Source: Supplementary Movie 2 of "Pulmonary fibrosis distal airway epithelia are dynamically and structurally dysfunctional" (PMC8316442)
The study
The authors grow primary human epithelial cells from the small airways (under about 2 mm wide) of people with IPF and of people without lung disease. The cells form a confluent layer on porous Transwell membranes and mature at an air-liquid interface (ALI). The authors film the layers at different ages and measure cell movement and cell shape. In this field, a layer whose cells migrate together is called unjammed, and one whose cells stay in place is called jammed.

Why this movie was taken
It is the early time point for patient cells, an untreated IPF distal airway layer at day 4 of ALI. Companion movies show control cells at day 4 and both kinds at day 14. Phase contrast, no fluorescent marker, single panel, 20x, one image every 5 min for 200 min. The red clock is in hours:minutes. Scale bar 100 µm.

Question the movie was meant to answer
At this early stage, do the cells in the IPF layer move or stay in place, and if they move, how?

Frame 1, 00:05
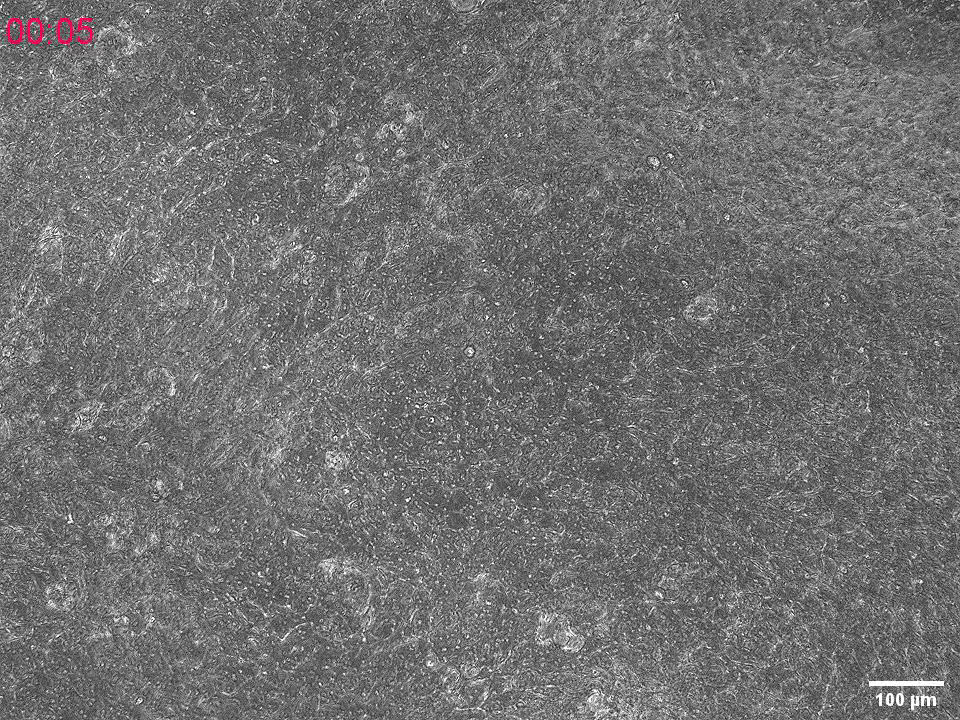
This layer is a sheet of human small-airway epithelial cells from an IPF lung, four days after air replaced the medium above it. Cultures at this age are usually mostly basal-like progenitors, and ciliated and secretory cells typically take weeks to mature. Neighbours are coupled by E-cadherin junctions tied to actomyosin, while integrins let each cell pull on the membrane below. The balance of propulsion, adhesion and cortical tension decides whether cells can slip past or travel with their neighbours (unjammed) or are held in place (jammed). In other airway cultures, layers move early and jam as they mature, and asthmatic cells jam later. The movie asks where IPF cells stand at this early stage.

The cells already form a confluent sheet, with no open gap or free edge, so any migration would have to occur within a packed layer rather than into empty space. The sheet is uneven: streaky areas suggest locally elongated, aligned cells beside smoother regions, and the scattered bright round bodies are probably rounded, dividing or shed cells. Individual borders are hard to trace, partly because the porous membrane may add fine speckle. Alignment hints at collective order, but one frame cannot show whether the cells move.

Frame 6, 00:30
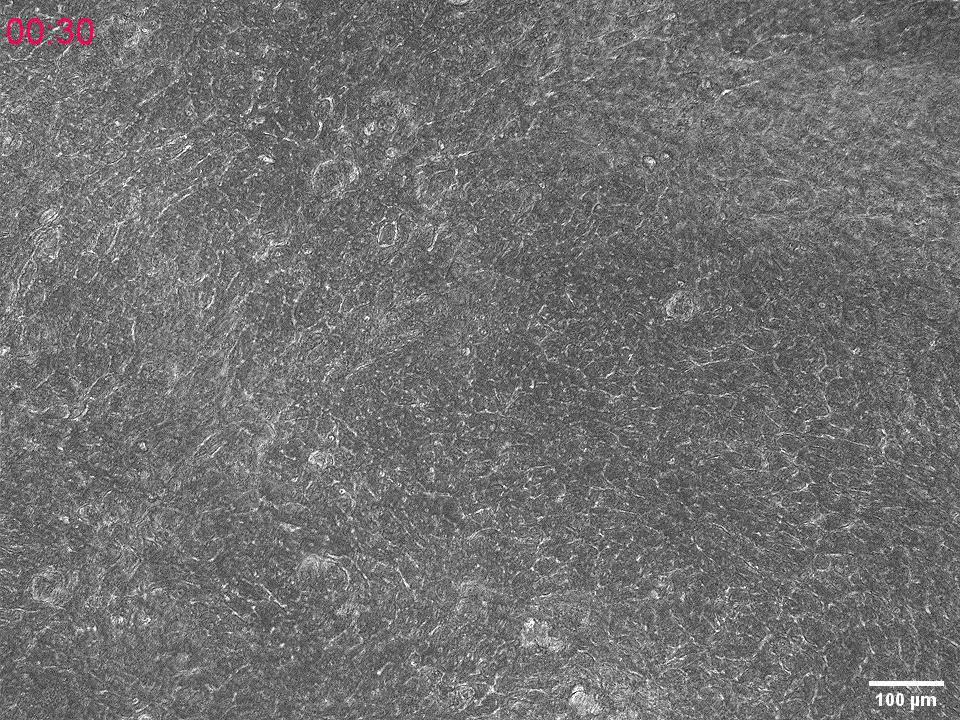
The IPF layer is already flowing although it has no gap to move into, and its flow curves. In the lower part of the sheet, raised cell clusters travel about 11 to 15 µm in 25 minutes, after allowing for roughly 6 µm of stage drift that spots on the membrane share. Cells in the streaked region move nearly at right angles to that heading, and at its far edge the sheet texture has turned further still, so direction changes gradually over hundreds of micrometres. Such cooperative flow within a packed sheet is the unjammed behaviour the movie is testing for. Probably each cell pulls on the membrane through integrins and actin-driven protrusions extended beneath its neighbours, as in other migrating epithelial sheets (PMC8784505), while junctions pass the pull along and turn headings gradually. The clusters alone could be loose material sliding on top, so tracking cell borders will be the better test.

The sharper cell outlines and fading speckle look like focus rising from the membrane into the cells, not remodelling. Some round bodies I called cells stay put and fade with that speckle, so they are probably membrane features or debris.

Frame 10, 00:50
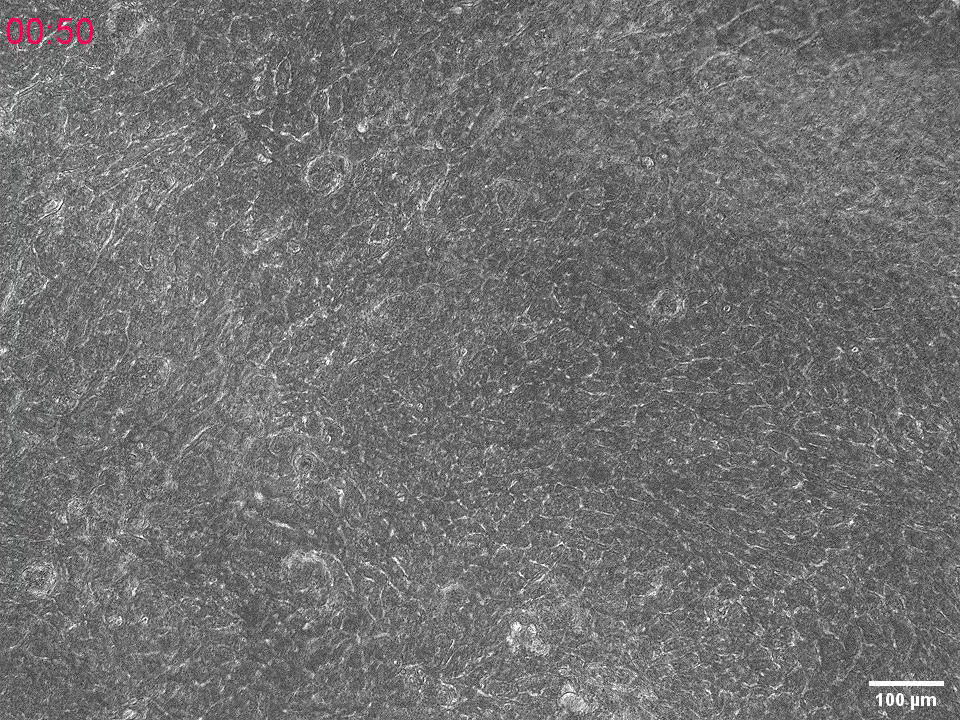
The IPF layer keeps migrating with no sign of arrest. The lower and ringed clusters cover about 8 to 14 µm in 20 minutes (roughly 25 to 40 µm per hour once slight stage drift is removed), much the same pace as before. A curved outline that looks continuous with the surrounding sheet travels with them. This favours the sheet carrying the clusters over debris sliding across it, though individual borders still cannot be followed reliably, partly because focus is shifting. For scale, a bronchial culture study counted layers as migratory above 1.8 µm per hour (PMC13213797).

Each region holds its own heading: cells of the lower sheet keep their course, while those in the streaked region and beyond it stay on their turned paths, so this is not random jostling. Junctions probably transmit tension between neighbours and keep front-rear polarity aligned, with Rac-driven protrusion ahead and myosin contraction behind. The flow is not uniform, however: at the trailing side of the sheet, behind the main stream, one patch lags and a border there shifts by less than about 5 µm. These cells may grip more strongly or be pulled in opposing directions. No gap opens around them.

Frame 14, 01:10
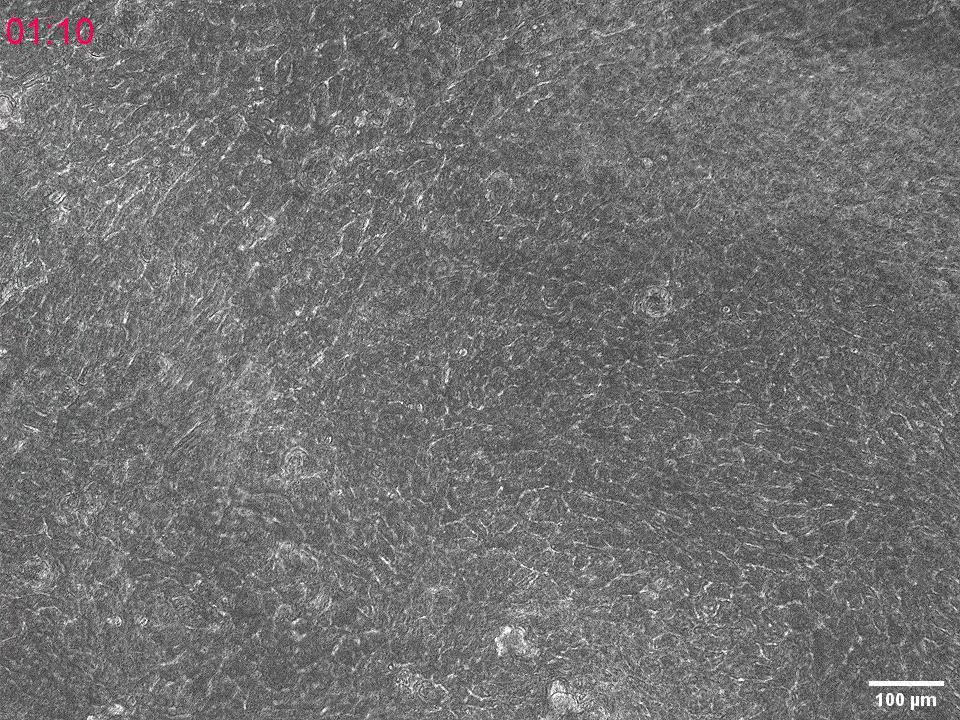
The IPF layer is still flowing at about the same pace, and the evidence that the cells themselves are moving is now stronger. The border texture around the lower clusters advances about 14 µm in 20 minutes, in the same direction and at nearly the same speed as the raised clusters (roughly 11 to 14 µm), while small spots beside it stay fixed. This makes loose material sliding over a still sheet unlikely.

Two neighbouring clusters keep almost the same spacing as they advance, so local cells travel largely together rather than past one another. Junctions probably hold these neighbours in shared motion while each cell renews its grip on the membrane. Elsewhere borders form parallel streaks, some along the heading and others oblique, so elongation and direction do not match everywhere. The patch behind the main stream still lags, so speed is also set locally. Whether cells slowly exchange neighbours remains unresolved, because most borders drop in and out of focus.

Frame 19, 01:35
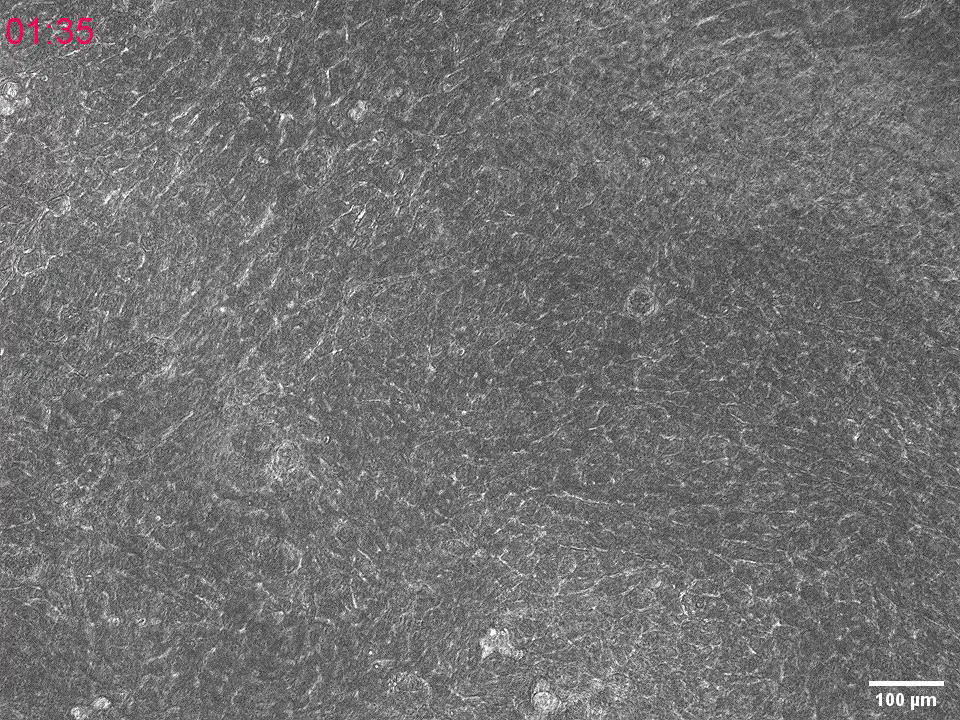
The IPF layer keeps flowing as a cohesive sheet, so it remains unjammed, but speed and heading differ between regions. The two raised clusters at the lower edge travel about 16 to 17 µm in 25 minutes (roughly 40 µm per hour) and keep nearly the same spacing. The ringed, probably domed, cluster deeper in the sheet covers about 13 µm, and the patch behind the main stream barely advances. At the far edge of the streaked region a cluster runs fastest, about 24 µm, having turned past a right angle to the main flow and roughly along the local streaks. Slower regions may grip the membrane more strongly or carry less aligned traction, yet no gap opens, so junctions and cell deformation apparently absorb the mismatch.

A small bright body in the streaked region, which had kept its size, begins to enlarge, from about 270 to over 400 µm², while it travels about 11 µm with the cells around it. The lower clusters show no matching growth, so focus alone is unlikely to explain it. Cells may be rounding up and gathering there, perhaps in the course of extrusion. Neighbour exchange remains unresolved, because focus still alters which borders are visible.

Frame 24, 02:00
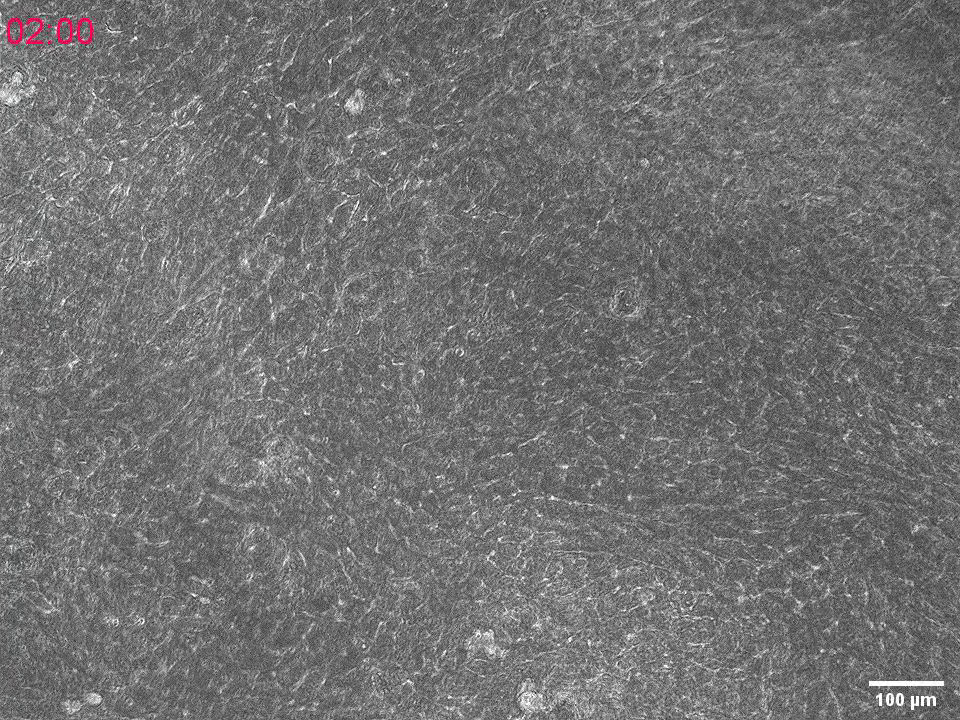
The IPF layer is still unjammed, and its flow bends: different regions migrate along different headings within one continuous sheet. The two lower clusters and the ringed one advance about 14 to 17 µm in 25 minutes along the main heading, while a cluster in the streaked region travels about 12 µm roughly at right angles to it. Border texture around that cluster moves in nearly the same direction, so cells there are moving too. A cluster at the near corner takes an intermediate heading, and the one at the far edge turns further.

The pattern resembles part of a broad swirl, as in other unjammed airway layers (PMC7542457), though its centre is not visible. Probably neighbours align their traction through junctions, so headings turn gradually. No tear opens, so cells must be deforming or exchanging neighbours, which I cannot yet distinguish.

The cluster in the streaked region is the small body that began enlarging, and it keeps growing, from roughly 420 to about 650 µm². Its granular outline suggests several rounded cells gathering or being pushed up from the sheet, though phase contrast cannot show whether they are dying, dividing or piling up.

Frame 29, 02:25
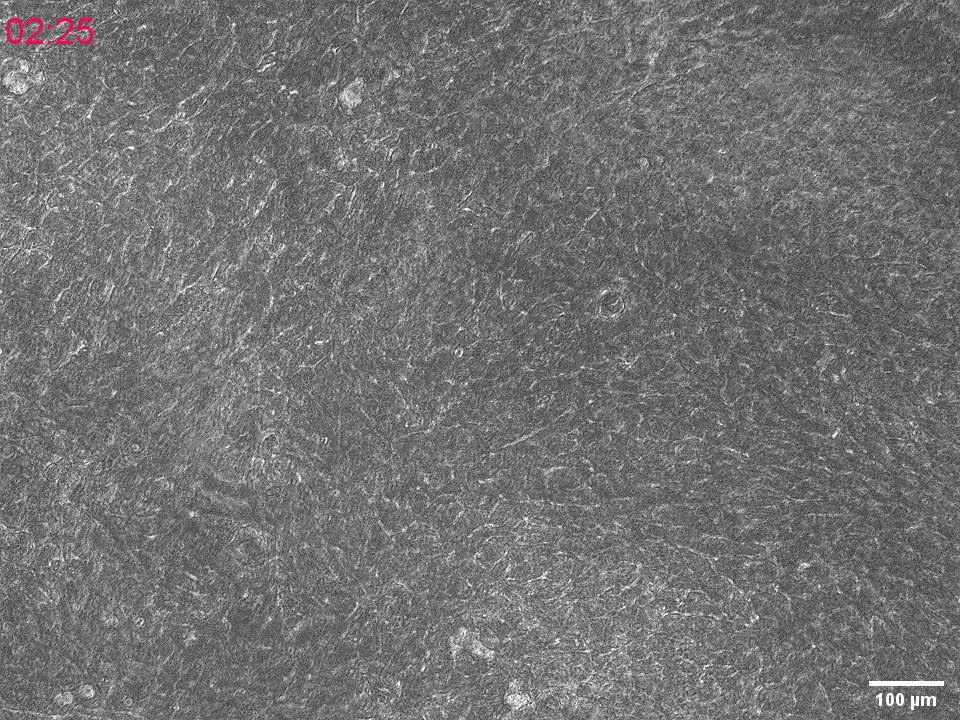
The IPF layer remains unjammed, and the curved flow is holding its shape rather than breaking up. The two lower clusters and the ringed one each advance about 14 to 16 µm in 25 minutes, as before. Cells at the near corner carry their cluster about 11 µm on an intermediate heading, and the cluster in the streaked region again moves about 12 µm nearly at right angles to the main flow. At the far edge, the cluster travels about 18 µm and has turned past that right angle, so headings rotate in one sense around this arc, while spots on the membrane shift by only 1 to 2 µm.

Such persistence suggests that neighbours keep their polarity aligned, probably through junctional tension, rather than each cell choosing its own path. The two lower clusters keep their spacing, but one loosens into two lobes, perhaps as its rounded cells shift or the sheet beneath strains. The cluster in the streaked region instead goes on enlarging, to about 900 µm², and puts out a narrower extension, as if more rounded cells were joining it. No gap opens. Many borders are faint because image contrast is falling, so fading borders do not mean lost junctions, and neighbour exchange stays unresolved.

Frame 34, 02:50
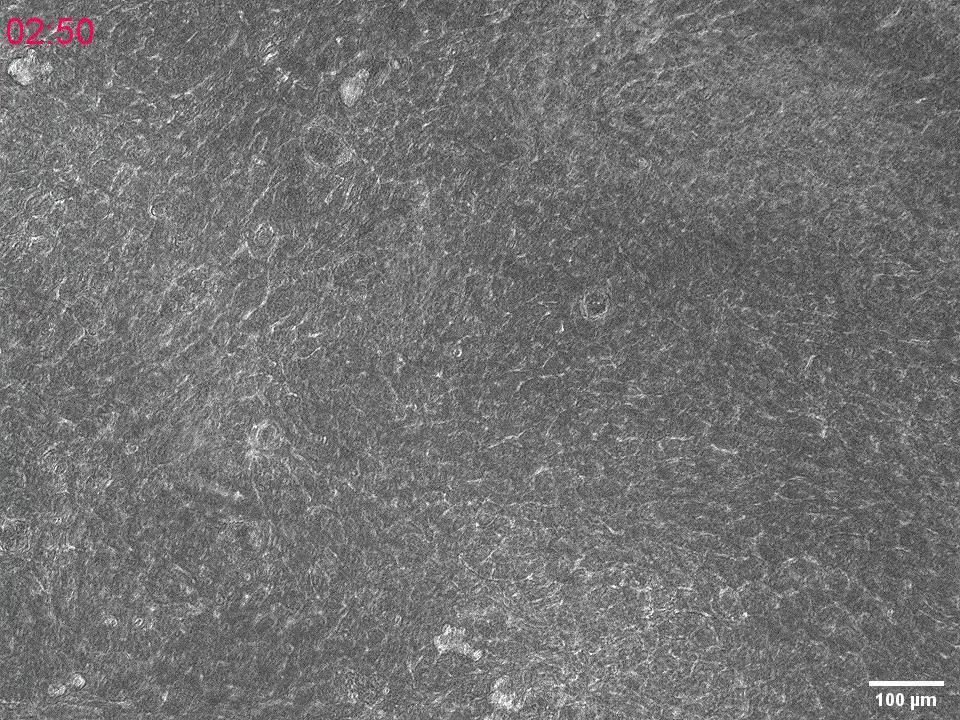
The IPF layer is still unjammed, with the same curved flow after nearly three hours. The two lower clusters and the ringed one advance about 15 to 16 µm in 25 minutes. Cells at the near corner and far edge carry theirs about 13 to 14 µm, while the streaked region is slower, about 10 µm, and membrane spots again shift only about 2 µm. A cluster inside the arc also covers only about 10 µm, as expected if cells there lie where the stream bends, though stronger grip or opposing neighbour pulls could also slow them.

The lower cluster I saw loosening into two lobes stays together, so it was probably changing shape, not separating. In the streaked region the enlarging body reaches about 1,000 µm². Beside it, a rounded outline about 60 to 70 µm across clears again, now with a dark interior. It lies where the flow would have carried the bright-rimmed ring seen during the first hour, so this is probably the same multicellular bulge or fluid-lifted dome returning to view, not a new one. A smaller ring nearby, already visible at 02:00, also persists. No gap opens; neighbour exchange remains unresolved.

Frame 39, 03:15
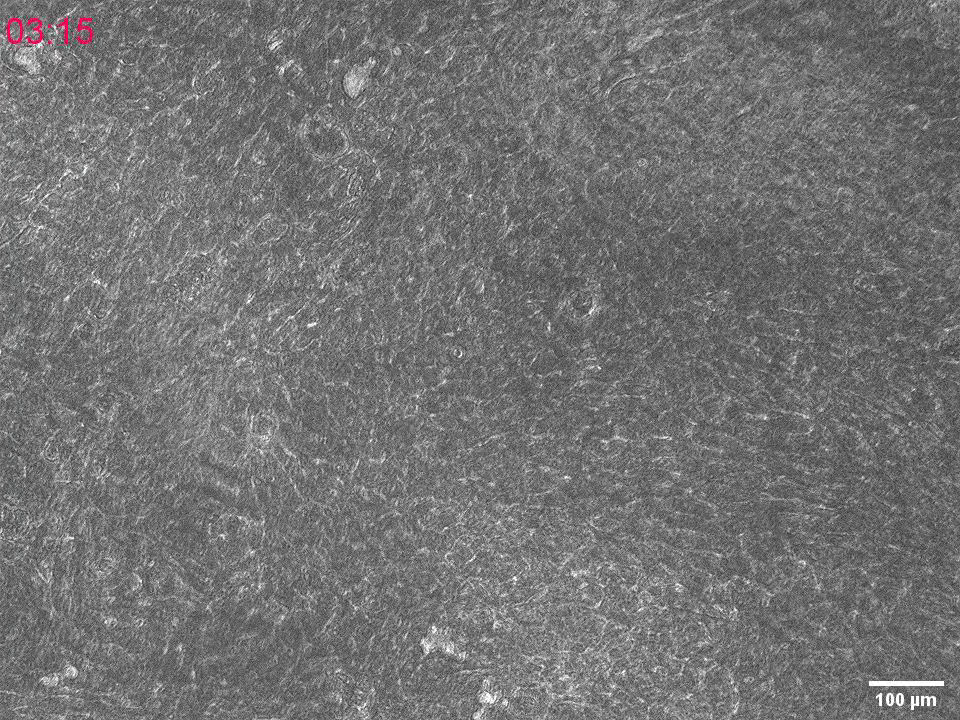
The IPF layer is still unjammed near the end of the recording, with no sign of the flow slowing overall. Cells carry the two lower clusters and the ringed one about 16 to 18 µm in 25 minutes. The near corner, far edge and streaked region travel about 13 µm along their rotated headings, while the cluster inside the arc moves only about 9 µm. Since the start, and after removing stage drift, the lower clusters have covered roughly 120 to 140 µm, many cell widths, so these cells are migrating rather than jostling in place. Junctional coupling probably sustains this shared polarity.

The patch behind the main stream, which had lagged since the early frames, now moves two to three times faster and along the main heading, though still more slowly than the stream. Neighbours may be drawing these cells in through tension, or their own polarity may have turned. The larger rounded outline moves about 10 µm, much like the enlarging body beside it, so it probably belongs to the cell layer, as a bulge or dome. The smaller outline fades, which focus could explain. No gap opens, and neighbour exchange remains unresolved.

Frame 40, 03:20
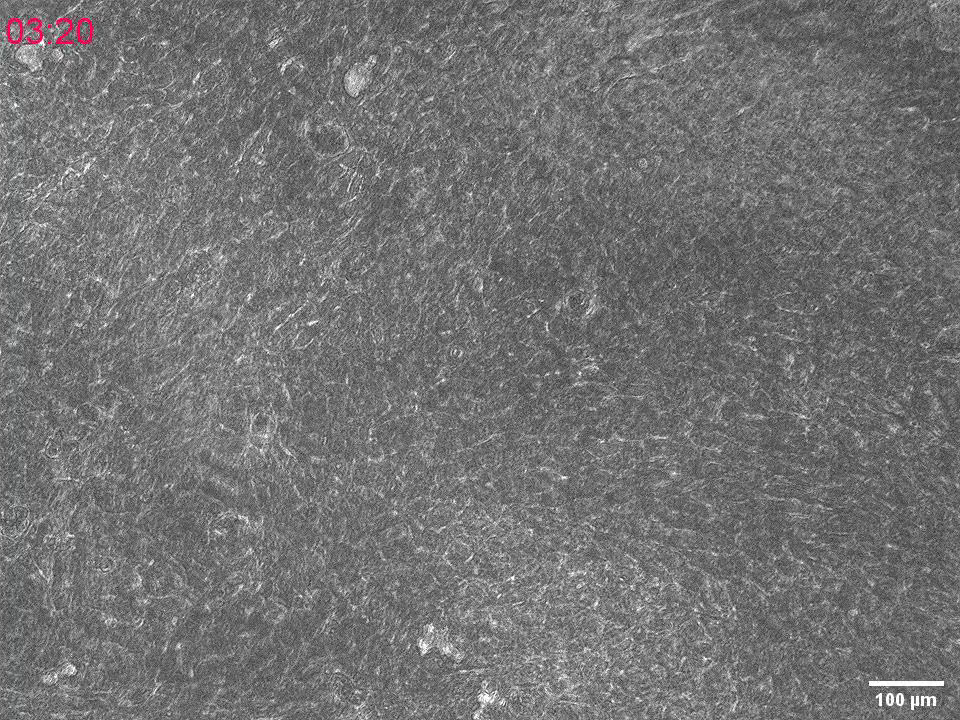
The IPF layer is still flowing when the recording ends, so it does not jam during these 200 minutes. Over the last 5 minutes the two lower clusters and the ringed one advance only about 1 to 4 µm, near the limit of what can be measured but in keeping with the earlier pace. The far-edge cluster steps about 4 µm along its turned heading, so the curve is still there.

At day 4, then, these cells migrate cooperatively within a confluent sheet, along a persistent curved path that is faster in some regions than others. Sustained traction on the membrane, aligned through junctions, probably drives this. The body in the streaked region ends about four times larger than when it began to grow, so the moving sheet also seems to gather or expel cells locally. Unjamming here could reflect IPF or simply immaturity, which only the control and day 14 layers can separate. Neighbour exchange remains unresolved.

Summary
Human small-airway epithelial cells from an IPF lung form a confluent sheet, with no visible gap from 00:05 to 03:20. Throughout that time the sheet flows, probably because each cell pulls on the membrane through integrins and actomyosin while cadherin junctions align neighbours. Stationary spots on the membrane reveal about 17 µm of stage drift, roughly half of it before 00:50. After subtracting it, cells carry the lower clusters and the ringed one about 125 to 145 µm, roughly 40 to 45 µm per hour, with no lasting slowdown. The flow is curved from the start: the lower sheet keeps its course, the streaked region moves nearly at right angles, and the far edge turns further at about 50 µm per hour. This pattern persists to the end. Not every cell keeps pace: a patch behind the main stream barely advances for about two hours and then begins to follow. From about 01:15 a small bright body in the streaked region enlarges about fourfold, to nearly 1,200 µm², as it travels with the sheet. The rounded outline that clears by 02:50 is probably the ring already visible at 00:05 and 00:50.

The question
The cells in the IPF layer move. They travel cooperatively inside a confluent sheet, so at day 4 the layer is unjammed. The movie answers "move or stay" clearly: displacements are far larger than the drift, and border texture travels with the clusters. It answers "how" only partly. Headings are shared over hundreds of micrometres and bend gradually between regions, but borders are too unclear to show whether neighbours exchange places or to measure cell shape. This film alone cannot show whether the behaviour is specific to IPF. In the companion films, visible cells in the day 4 control also move, at a broadly similar pace, the day 14 control is almost still, and the day 14 IPF layer still flows. Early movement is therefore not peculiar to IPF; what differs in these films is that it lasts. That fits reports that jamming is delayed in diseased airway cultures, including IPF (PMC13213797), but these are single films.

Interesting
First, the flow curves like part of a swirl, with slower cells where the stream bends. This could reflect long-range alignment of polarity through junctions. I am fairly sure of the arc and unsure of a centre. Wider-field velocity maps, with and without E-cadherin or Rac inhibition, would test it.

Second, in the inner streaked region cells at first travel steeply across many of their visible borders, whereas in the lower stream borders lie close to the heading. The border direction there hardly changes, but in several places the flow later turns toward it. Cell alignment may therefore guide where the sheet goes next, or both may follow tissue stress. My confidence is low to moderate, because borders fade. Membrane-labelled cells combined with traction and stress maps could separate these.

Third, ringed outlines persist while moving with the sheet, and one bright body grows. The rings could be fluid-lifted domes or multicellular bulges. The growing body could be rounded cells gathering, or extruding, since crowding makes live cells extrude in other epithelia (PMC12571905). I am fairly sure both travel with the layer and unsure what they are. Confocal stacks with death and division markers, and blocking ion transport to see whether the rings flatten, would distinguish these.

